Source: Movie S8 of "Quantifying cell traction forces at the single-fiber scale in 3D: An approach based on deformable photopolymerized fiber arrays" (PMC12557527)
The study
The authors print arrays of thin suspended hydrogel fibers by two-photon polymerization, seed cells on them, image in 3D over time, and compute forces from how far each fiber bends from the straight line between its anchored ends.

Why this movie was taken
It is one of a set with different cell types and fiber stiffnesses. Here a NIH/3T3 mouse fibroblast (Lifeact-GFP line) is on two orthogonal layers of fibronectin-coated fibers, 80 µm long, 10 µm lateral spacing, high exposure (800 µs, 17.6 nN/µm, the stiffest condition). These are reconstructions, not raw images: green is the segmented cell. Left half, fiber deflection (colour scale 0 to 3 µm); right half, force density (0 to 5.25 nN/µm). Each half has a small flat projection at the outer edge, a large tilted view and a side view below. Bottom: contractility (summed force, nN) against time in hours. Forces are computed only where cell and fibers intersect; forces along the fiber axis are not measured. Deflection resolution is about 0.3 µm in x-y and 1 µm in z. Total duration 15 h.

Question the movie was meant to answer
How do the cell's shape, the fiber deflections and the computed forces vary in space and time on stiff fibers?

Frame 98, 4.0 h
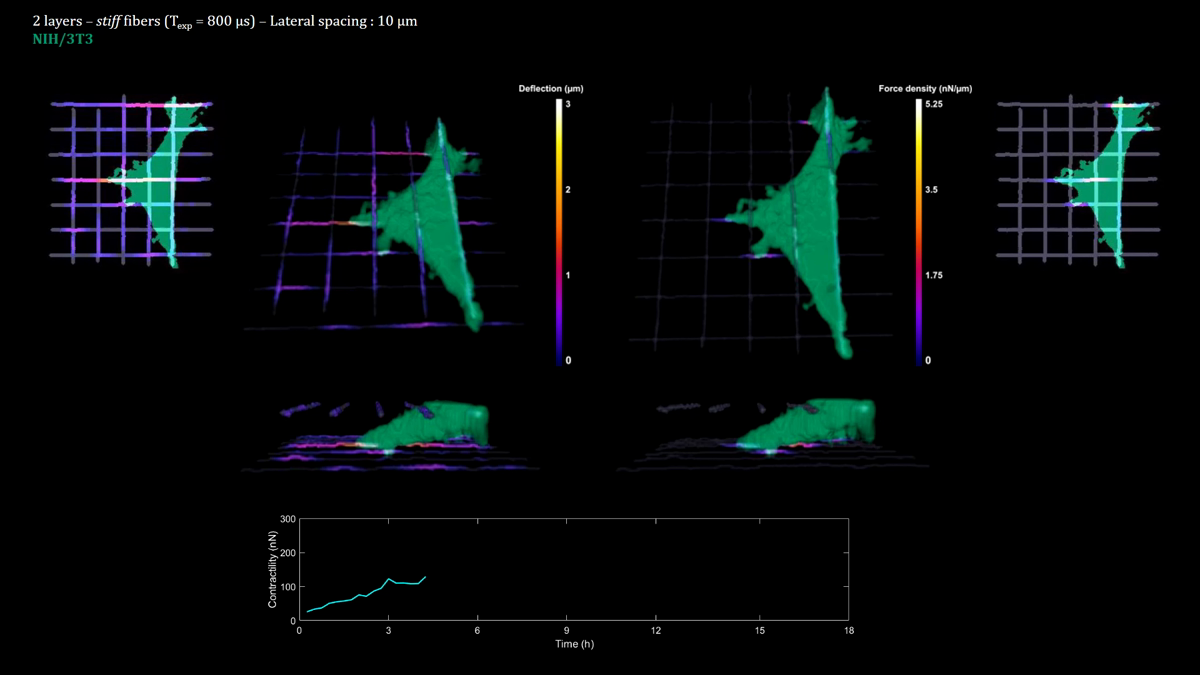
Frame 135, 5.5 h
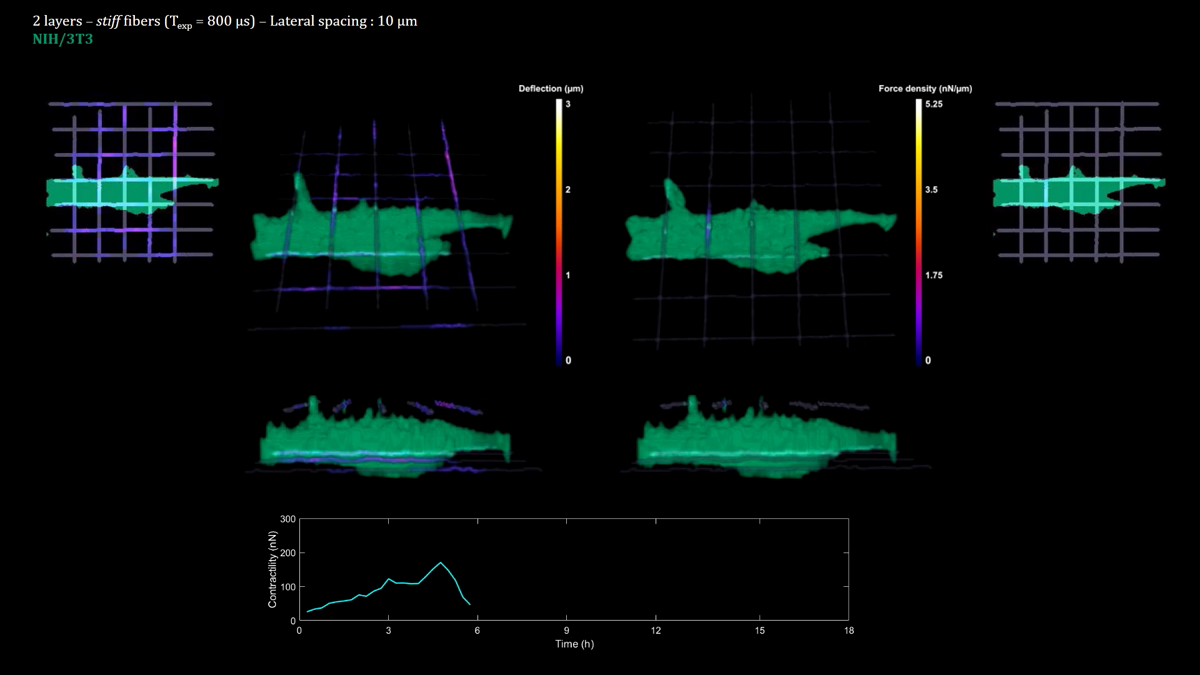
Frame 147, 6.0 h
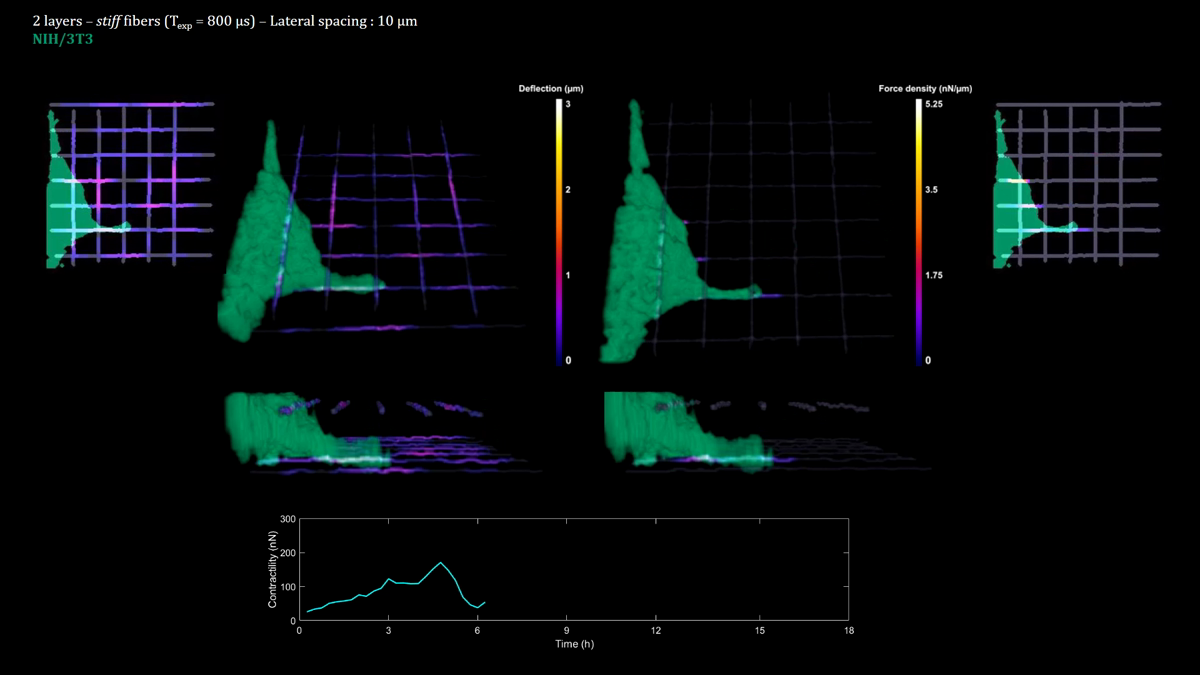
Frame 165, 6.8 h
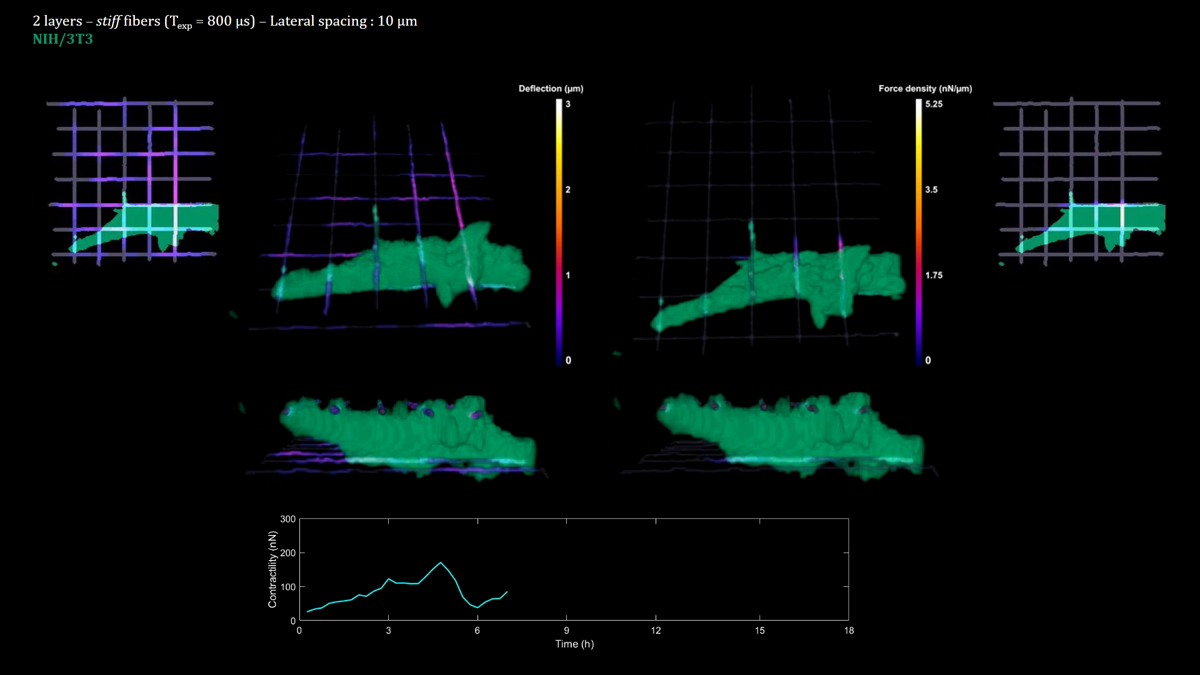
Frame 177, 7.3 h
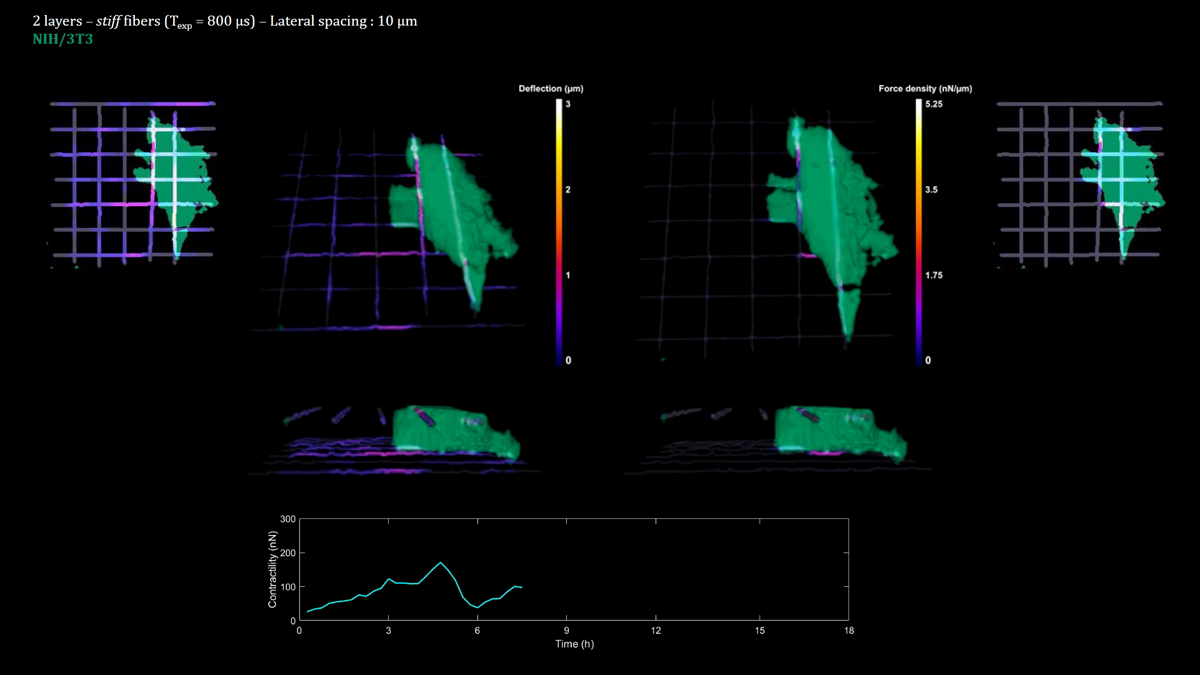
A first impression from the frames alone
Measured force starts to collapse before the tail lets go, while the edge fiber is still strongly bent. Seen: contractility peaks near 170 nN at about 4.5-4.75 h, when the cell is held between a new arm and its old tail. The lower fiber under the arm relaxes by 4.8-5.0 h and the total falls to about 120 nN. At 5.1 h the edge fiber still shows force density near the top of the scale and the tail is still attached. The tail shortens and the fiber recoils only afterwards. Tail release therefore cannot have started the force drop. Inference: grip under the front slips or remodels first, or the cell rotates its pull into the unmeasured fiber axis, and tail release follows. In the usual picture of rear retraction, tension builds until the rear adhesion breaks. Confidence is moderate for the order and low for the mechanism, because this is one clear event sampled every 15 min.

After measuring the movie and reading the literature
Arm fiber unloads before the tail visibly releases
In one event in one fibroblast, sideways force on the fiber under a new arm falls before the old tail visibly lets go, but the force curve is blurred by averaging, the method cannot see pull along fibers, and other releases examined do not show the same order.

Missing tests first. The cause needs adhesion and myosin markers, faster imaging, a tail cut, or a full three-dimensional force balance; none can be had from this movie. The order is seen in one event, and 1 of 4 releases I examined shows it clearly.

A fibroblast on crossed stiff fibers is held between an old tail on an upper edge fiber and a new arm on a lower fiber. Plotted force peaks at 169 nN at 4.75 h and is 121 nN at 5.25 h. The tail is present at 5.25 h and gone at 5.5 h.

The plot is a blurred clock. It fits a centred three-point mean of the map sum (r 0.96 against 0.75 raw), with similar weights in all five movies fitted. Its 5.25 h value includes the post-release frame. A still-bent row-3 fiber also scores zero at 5.25 h because the cell mask has left it. Neither fault creates the order: the unsmoothed sum falls 48% by 5.25 h as mapped, and about a third with row 3 put back. About two thirds of the loss comes at or after release.

Fiber by fiber, the arm fiber's in-plane bend drops from about 1.3 to 0.5 um by 4.75 h; its colour force drops only by 5.0 h, so the measures disagree by one timepoint. The edge fiber loads to 5.0 h. Its in-plane bend then eases by 5.25 h, before visible release, though its colour force does not. That partly contradicts 'recoils only afterwards'.

The mechanism is inferred. The arm stays long within the field and the edge fiber bends increasingly toward it, which favours pull turning along the arm's fiber over slip at the front. Supplementary Note 3 shows such hidden force in another cell. But the tail's own pull is along a fiber, and the bend that should balance it halves before release. Early partial tail slip is therefore open, and 'cannot have started' holds only for the visible release.

Against generality: in S9 the rebuilt sum is highest just before the arm leaves; S7 is unclear; S6 falls without visible release. In S8 itself, an upper end withdrew between 4.25 and 4.5 h while the sum rose.

The nearest opened papers are the source itself and PMC6414652, in which rear failure triggers recoil. What is left is one per-fiber sequence. Figs 1-3 and 5 were not opened.

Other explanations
1. Partial tail slip or softening begins first (about 0.25, could coexist). For: downward bending of rows 3 and 4 must be balanced largely by the tail's unseen pull along column 5, and their summed mean bend falls 1.06, 0.80, 0.55, 0.50 um over 4.5-5.25 h. Against: tail width shows no clear trend. Its tip leaves the field, so this stays open, and 'tail release cannot have started the drop' is shown only for the visible release.
2. Front grip slips first (about 0.1). For: row 4 unloads first. Against: the arm does not visibly shorten and the edge fiber bends further toward it; but slip beyond the field edge would not be seen.
3. General loss of contraction (about 0.1). For: from 5.5 to 5.75 h nearly all mapped force vanishes, after the tail has gone. Against: the edge fiber loads to 5.0 h while row 4 unloads.
4. Smoothing and mask dropout make the whole effect (about 0.05). For: both are present. Against: the unsmoothed sum still falls before release, and row 4's in-plane bend drops over 0.7 um between 4.5 and 4.75 h, independent of both.

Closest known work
Nearest: PMC12557527 (source, opened): bending of one layer is balanced by unmeasured along-fiber force on the other. Same mechanism; another cell and stiffness, no order against release. PMC6414652 (opened, passages): NIH3T3 in fiber matrices store tension until the trailing edge fails and the matrix recoils. Same cell line; no per-fiber forces or early front unloading. PMC8942371 (opened, passages): Rac1 and traction around local edge retraction in HT1080 on flat gels, seconds scale. PMC13192779 (opened, passages): fibroblast traction states over hours, no tail release order. Left as new: only the per-fiber order in this one event. Other hits were seen as abstracts.

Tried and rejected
My first verdict, that the order is mainly an artefact, is withdrawn: the unsmoothed sum falls at least as much before release (30-48%) as the plot does (28%). My first count of '0 of 3' other drops is also withdrawn: the S6 drop shows no visible release. Median-of-3, 5-point, trailing and leading means fitted the curve less well than a centred 3-point mean; shifted raw sums also did. Tail widths show no clear thinning. Two early plot digitisations used wrong axis limits and were discarded. A whole fiber lit yellow near 13.7 h was excluded as an outlier from the main fit. Exact forces in nN per fiber were not attempted.

